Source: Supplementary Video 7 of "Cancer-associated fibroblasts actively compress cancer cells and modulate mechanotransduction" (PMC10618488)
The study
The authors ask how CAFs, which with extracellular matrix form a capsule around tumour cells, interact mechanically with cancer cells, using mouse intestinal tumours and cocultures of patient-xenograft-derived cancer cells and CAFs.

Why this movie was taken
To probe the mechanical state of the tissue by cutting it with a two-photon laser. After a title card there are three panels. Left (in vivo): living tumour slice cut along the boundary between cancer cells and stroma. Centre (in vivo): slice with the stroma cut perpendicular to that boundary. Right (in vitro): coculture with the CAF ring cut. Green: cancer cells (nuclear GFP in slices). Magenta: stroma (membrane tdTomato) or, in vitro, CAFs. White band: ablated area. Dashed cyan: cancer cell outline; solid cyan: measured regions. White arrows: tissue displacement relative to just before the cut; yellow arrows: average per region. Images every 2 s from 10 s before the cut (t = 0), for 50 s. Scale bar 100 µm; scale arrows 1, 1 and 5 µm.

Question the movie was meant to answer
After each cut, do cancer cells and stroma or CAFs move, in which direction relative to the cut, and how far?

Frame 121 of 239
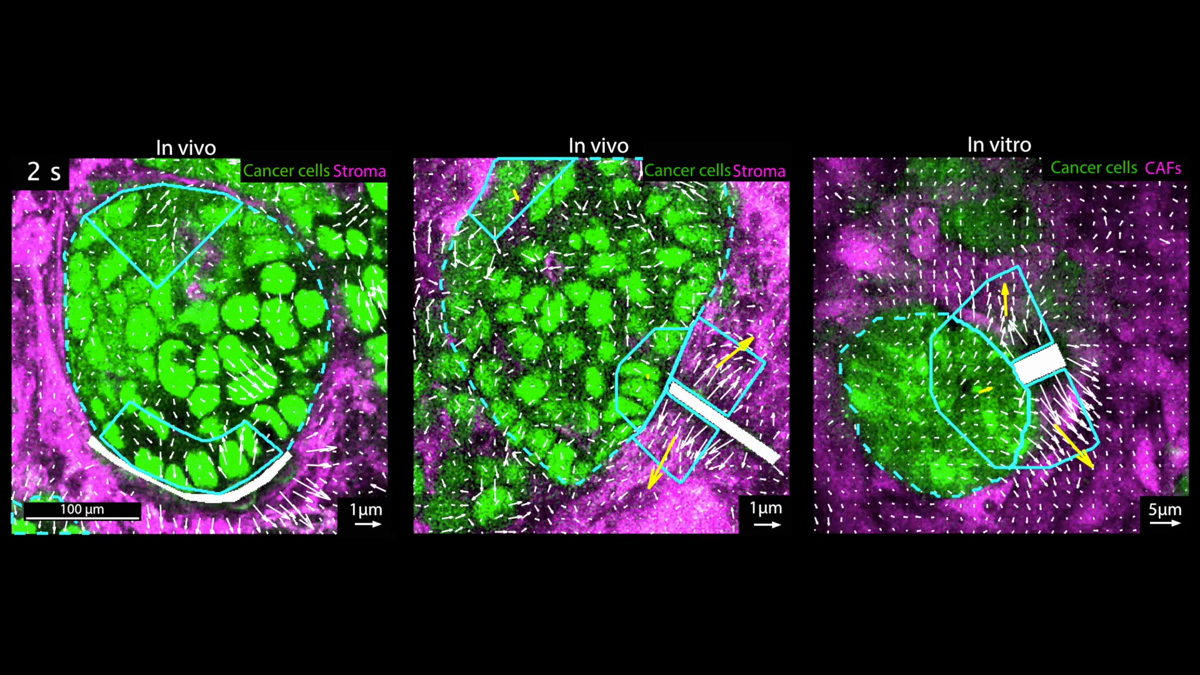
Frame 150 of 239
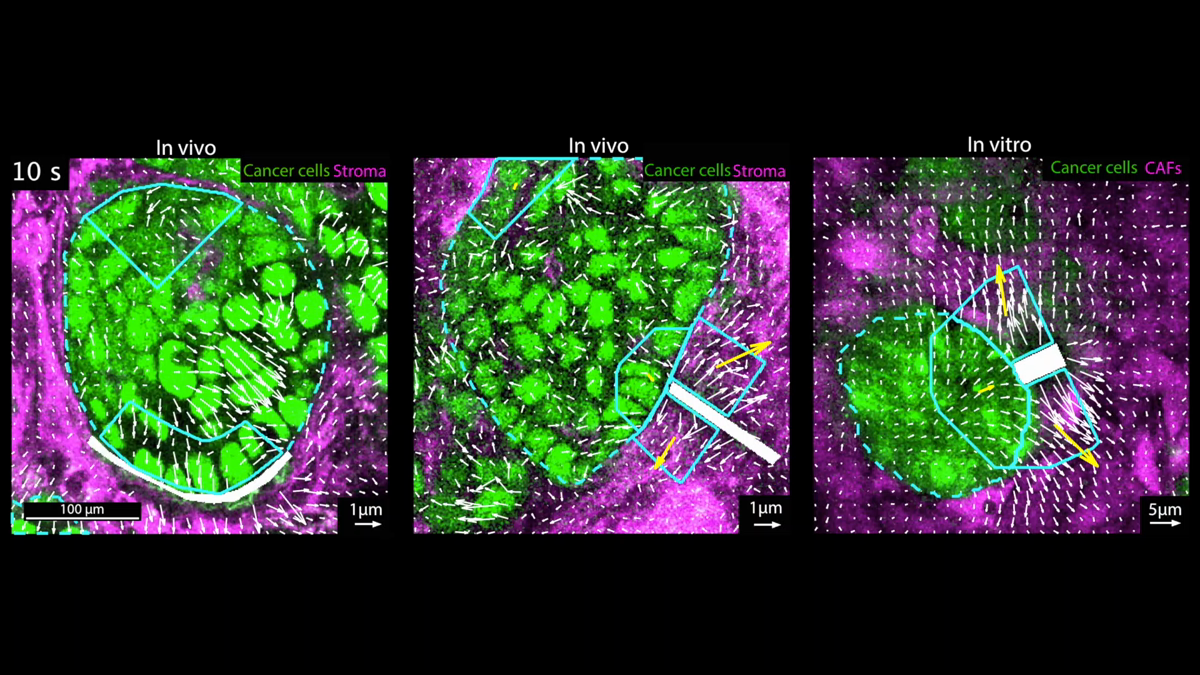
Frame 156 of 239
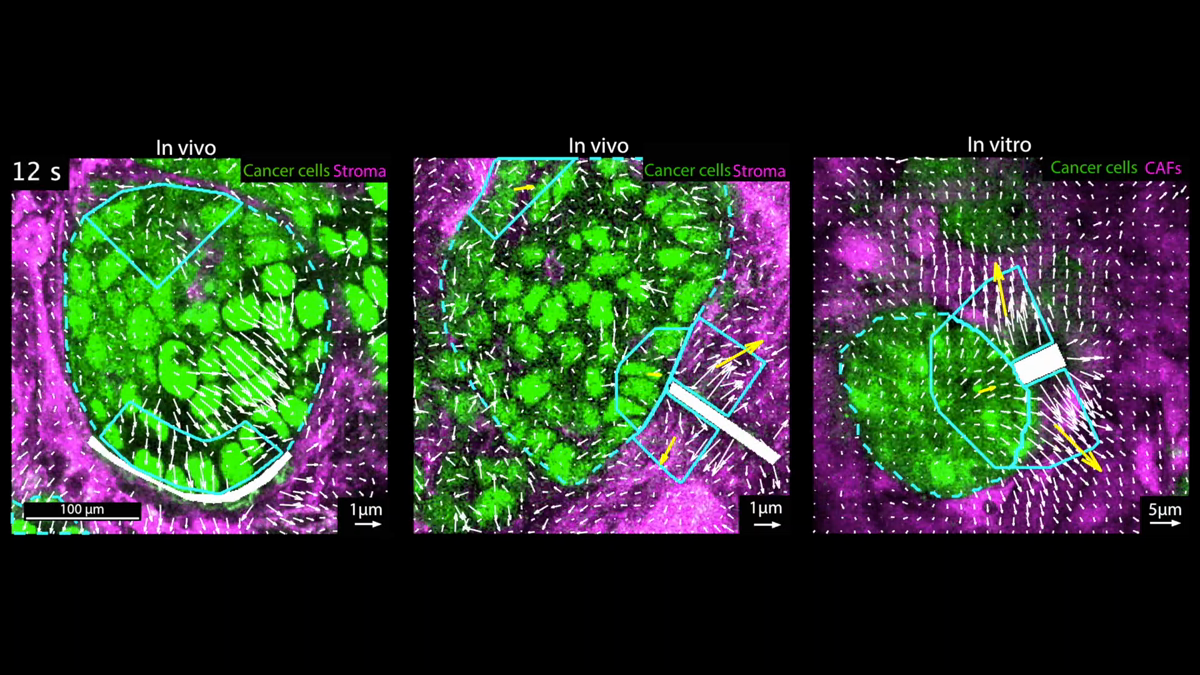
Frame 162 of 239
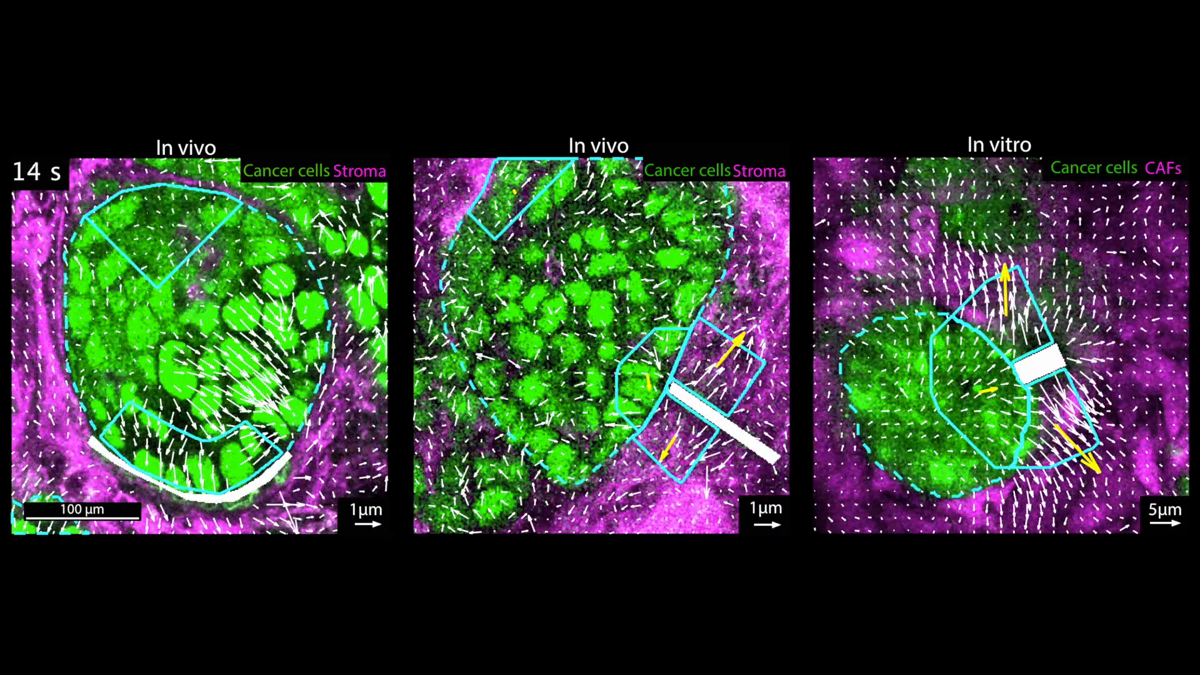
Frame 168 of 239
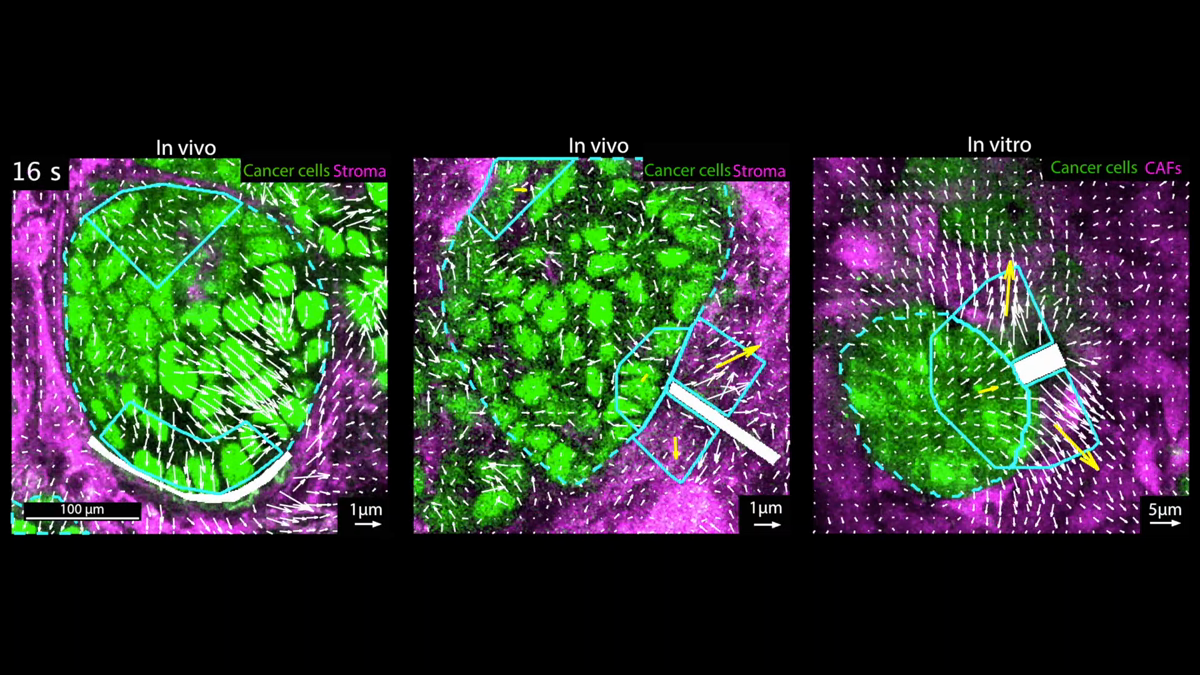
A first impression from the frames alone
The nest moves most at a deep focus and converges on one cut end, rather than moving most at the freed margin. Seen: at 2 s the clearest coherent motion is in a small deep group near one flank of the nest. The field then spreads to neighbours and its arrows converge near the cut end, beside border that was not cut. The marginal row next to the opening moves less (about 2.5-3 µm against 4-5 µm). Established: simple decompression into a slit should give the largest displacement at the free surface, decaying inward. Inference: convergence means cells there are squeezed, leave the plane, or fill a space hidden out of plane. Candidates are a capsule breach above or below the plane, drainage of a lumen or fluid pocket, or a soft weak point in the nest.

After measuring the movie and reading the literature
Deep tumour cells move after an edge cut
After one tumour nest was cut free along part of its edge, cells well inside it slid towards one end of the cut, but edge cells moved about as far once nuclei were tracked directly, so the claim that the interior moves most does not hold.

No test of cause was possible: there is one nest with this cut, no z-stack and no raw displacement field. What can be asked is whether deep cells move, and whether they move more than the freed edge.

They do move. At 10 s all 10 of 10 tracked nuclei in the deep right half shift towards the right end of the cut. Because arrows drawn on the movie could mislead a tracker, I pasted the later arrows on the pre-cut image and tracked again: false motion was 0.45 µm, against a real median of 1.82 µm, and all ten exceeded their own sham. The gap between two deep nuclei moves 2.9 µm within 2 s and 7.0 µm by 10 s.

They do not move more than the edge. The six marginal nuclei have a median of 2.05 µm at 10 s; at 40 s the medians are 4.25 and 4.23 µm, though overlay bias is then large. The margin is mixed: three of six move towards the cut at 10 s, two away. The drawn arrows do peak at 60-100 µm, but at marginal nuclei 51 and 52 they understate tracking by about nine and six times, against 2.4-3 times overall. Failure of small PIV windows there is my inference.

The convergence is less certain than it looks. Beyond overlay bias, 7 of 16 deep and flank nuclei change section by 10 s, four growing and three shrinking, but 3 of 12 left/apex nuclei also shrink. Out-of-plane motion is therefore plausible, not shown. A soft route at the cut end remains open; lumen drainage cannot be tested with a nuclear label.

Support elsewhere is thin. With perpendicular cuts, deep motion appears in one of two untreated nests, unsteadily, and in neither the blebbistatin nor the myosin IIA-deficient nest. This fits a role for CAF contraction but does not establish one.

The paper draws the field in Fig. 2a, and Fig. 2b measures only near and far regions; no supplementary caption read describes ablation. Cut spheroids are known to swell centrally and retract at the boundary. What is left as new is a depth pattern in one nest, plus a caution that the arrows under-report its edge.

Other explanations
1. No deep motion, arrows only: rejected (2%). 10 of 10 deep nuclei exceed their sham at 10 s.
2. Stage or focus drift (8%). Against: left/apex motion at 10 s is near sham (0.51 v 0.36 µm), and four sections grow while others shrink. For: left/apex nuclei move 1.3 µm by 40 s (sham 0.48) and 3 of 12 shrink.
3. A soft route or hidden breach near the right cut end (20%). For: deep vectors point there. Against: no cells are seen to cross the border; a patch outside the cut did not brighten, although a faint green trace is visible nearby.
4. Lumen or fluid drainage (7%). Not testable with a nuclear label.
5. Laser damage or cavitation as the main cause (8%). For: marginal nuclei 47-49 move away from the cut at 2 s. Against: 40 s of progressive deep motion.

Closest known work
PMC6488646 (opened): partial cuts in tumour spheroids cause 'swelling at the center and retraction at the boundary' within 3 minutes. Same: a cut releases stored compression with motion of the interior. Differs: mechanical cut, whole spheroid, no capsule, no map of displacement against depth in the passages read. PMC8726498 (opened): model paper that cites non-uniform anisotropic stress seen on release. PMC10869726 (abstract only): confined fibroblasts enwrap cancer spheroids. Left as new: only the depth pattern in one nest after capsule ablation, already drawn in Fig. 2a.

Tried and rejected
'Margin moves less': rejected for tracked nuclei. '4-5 µm deep': rejected for arrows. 'Deep first': at 2 s arrows are equally long at the margin. Section loss in nuclei 25 and 31: mostly reproduced by the overlay sham, withdrawn. Marginal nucleus 52 at 40 s: reproduced by sham, withdrawn. Nucleus 46 fades (area 0.35, sham 0.82) and is a poor motion marker. Centroids are more overlay-biased than tracks (sham 2.1 µm for nucleus 51 at 10 s), so the comparison rests on tracks. Neighbour-nest shrinkage in 10 and 17 is overlay artefact (0.83 v 0.89; 0.88 v 0.89). The overall 2.4-3 times gap between arrows and tracking is unresolved: legend scale, PIV, or overlay bias.

